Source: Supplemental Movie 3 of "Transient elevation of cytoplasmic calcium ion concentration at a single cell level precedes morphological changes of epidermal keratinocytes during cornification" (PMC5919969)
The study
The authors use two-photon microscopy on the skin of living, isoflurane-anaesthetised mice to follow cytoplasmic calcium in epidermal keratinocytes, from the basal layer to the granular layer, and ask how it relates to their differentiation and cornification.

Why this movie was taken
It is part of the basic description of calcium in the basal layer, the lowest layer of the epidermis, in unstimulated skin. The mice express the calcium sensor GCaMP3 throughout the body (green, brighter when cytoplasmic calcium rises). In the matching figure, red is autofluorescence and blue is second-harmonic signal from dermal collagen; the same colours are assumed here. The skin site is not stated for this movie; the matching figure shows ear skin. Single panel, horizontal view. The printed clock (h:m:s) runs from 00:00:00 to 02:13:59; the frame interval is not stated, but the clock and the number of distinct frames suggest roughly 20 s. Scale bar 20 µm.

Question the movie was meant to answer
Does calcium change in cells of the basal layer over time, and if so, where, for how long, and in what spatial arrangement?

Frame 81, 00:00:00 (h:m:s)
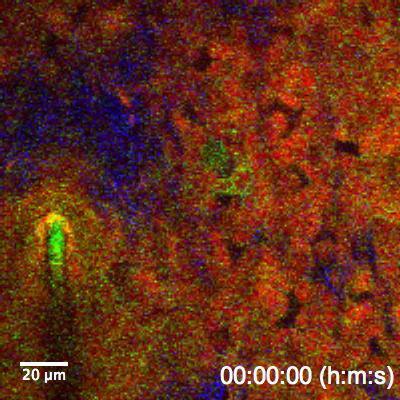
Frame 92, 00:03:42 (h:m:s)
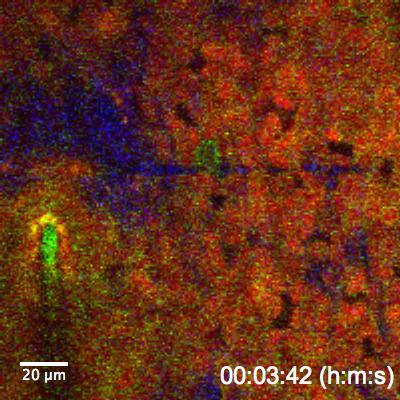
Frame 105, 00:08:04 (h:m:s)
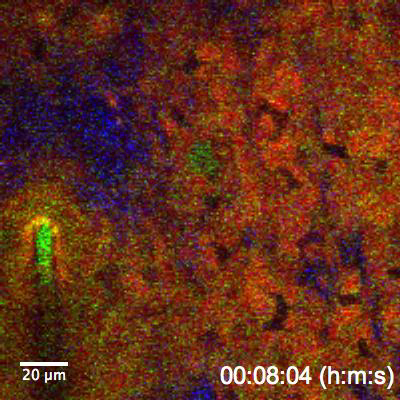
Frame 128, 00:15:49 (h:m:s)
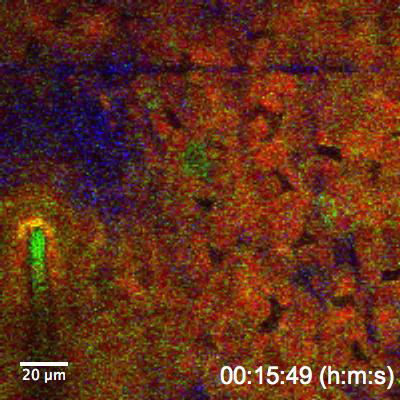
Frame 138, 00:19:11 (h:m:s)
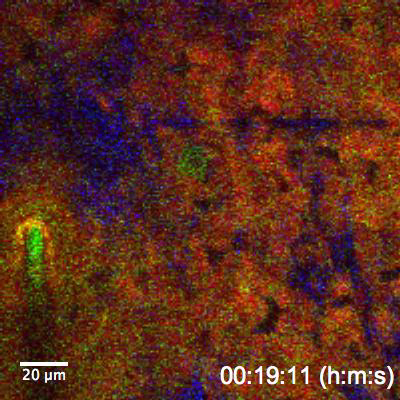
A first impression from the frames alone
The neighbourhood of the persistently bright cell is a recurrent hot spot for calcium rises. Notes: rises occur in contact with or close to this cell at 00:00:00, 00:04:42, 01:05:59 to 01:07:20, 01:25:51, 01:30:33 and 01:46:43 to 01:49:04, including two of the multicellular events. The sheet shows the first of these directly, just below the bright cell. Inference: the cell, or something beneath it such as a nerve ending, may make its neighbours excitable or release a messenger such as ATP. The bright cell does not always join, so it need not be the trigger.

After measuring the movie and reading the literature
Clustered calcium flashes around one bright cell
In living mouse skin, groups of deep epidermal cells repeatedly flash with calcium beside one large, steadily bright cell, but the paper that published the movie already reports this, and one cell in one movie cannot show that the bright cell causes it.

The tests that would settle the cause could not be run: there is no second such cell in the movies opened, no ablation, no marker and no faster imaging. What follows is an association around one cell in one field.

The deepest layer of mouse epidermis contains keratinocytes that flash with calcium alone or in groups. In this ~134-minute movie one cell stays bright throughout, and the first reader proposed that its surroundings are a calcium hot spot.

The listed events are real. After drift correction and red subtraction, an automatic detector recovered 6 of 6 listed bouts, and most detections are cell-shaped. The bright cell is oval, about 156 µm² against about 99 µm² per nearby basal cell, greener and less autofluorescent than its surroundings, which suggests but does not prove that it is not an ordinary keratinocyte.

The excess concerns clusters only. Four of five multicellular episodes lie within 25 µm of the cell, in under a tenth of the usable area (p=4e-4); small rises show none (3 of 35), and all episodes together only 7 of 40 (p=0.08). The cluster result is fragile. Joining bouts close in time gives 3 of 5, and a stricter size cut gives 2 of 3. Random layouts would put 4 of 5 in some disc 3% of the time, but 3 of 5 in 31%. It is persuasive only because the cell is an independent landmark.

Whether the cell drives its neighbours is unknown. It rises in three of six bouts, stays flat in three, and in the last bout neighbours are active about 40-80 s before it joins. Twenty-second sampling could miss faster rises. A steadily released messenger, a structure beneath, or an excitable keratinocyte patch all remain possible. Movie 2 has 30 clusters without such a cell, so the cell is not required for clusters in general. Bright spots in the four other basal movies are follicles, ordinary tissue or branched structures, so replication is not testable.

The paper already says this. Its Results report clustered spikes around a large oval bright cell, citing this movie. Its Discussion calls them frequent near such cells and suggests stimulation by dermal cells, and the movie's title states the association. Figures 1 and 2 do not show or measure it, nor does the supplement. A later study describes local and repeatedly spiking basal neighbourhoods, which fits the bystander rival.

The finding is therefore a sound rediscovery of the point the movie was published to show. What is added is a fragile distance test and evidence that the bright cell often does not join in.

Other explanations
1) Recurrently excitable keratinocyte patch, bright cell a bystander (about 30%). For: in Movie 2, 30 clusters >200 µm² occur with no such cell, and 4 sites inspected show ordinary keratinocytes; small groups that spike repeatedly are published (PMC10140546 Fig. 1E legend). Against: recurrence at one site in Movie 2 (maximum 4 of 30 within 25 µm) is itself only marginal (about 8% by chance), and that movie lasts minutes, not hours.
2) Shared structure below, such as a nerve ending or dermal cell (about 20%). For: authors suggest dermal cells. Against: no evidence here; no depth or marker, untested.
3) Chance plus field selection (about 20%). For: all-event p=0.08, 3 of 5 would fit some disc in 31% of random layouts. Against: the landmark is independent of the detector, and the paper reports the pattern.
4) Hair-follicle origin, unlikely. For: the shaft has its own cluster (f330-334) and weaker activity. Against: the bouts near the bright cell are separate from it.
5) Artefact (drift, line noise, bleed-through, laser), very unlikely. For: line dropouts exist, and a few detections are doubtful. Against: registered, red-subtracted events are cell-shaped with few negatives; the paper reports no linear relation of spike frequency to laser power.

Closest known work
PMC5919969 (source; opened): same cell, same movie, same observation, and the idea of local stimulation. Left as new: only a distance test and a trace of the bright cell, from one field.
PMC10140546 (passages opened): basal cells spike singly (about 66%) or in local neighbourhoods, some groups repeatedly over 30 min; G2 cells are needed and Cx43 coordinates; activity is not confined to fixed hotspots over 24 h. Same kind of clustered signal; no persistently bright oval cell in the passages read.
PMC9500148 (search abstract only): keratinocyte-nerve contacts and ATP; possible mechanism.

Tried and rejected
A hot spot for all calcium rises: not supported (7 of 40, p=0.08; small events 3 of 35). Robustness across Z, area, radius and merging: direction holds at 25 µm, strength does not. Bright cell as consistent leader: not supported. An earlier whole-cell ratio understated its rise at f402 because the surrounding ring rose too; a check corrects this. Bright cell as requirement for clusters: rejected by Movie 2. Bright spots in other movies as second examples: rejected on inspection. Drift or row noise: rejected. Searches gave no identity for the cell.

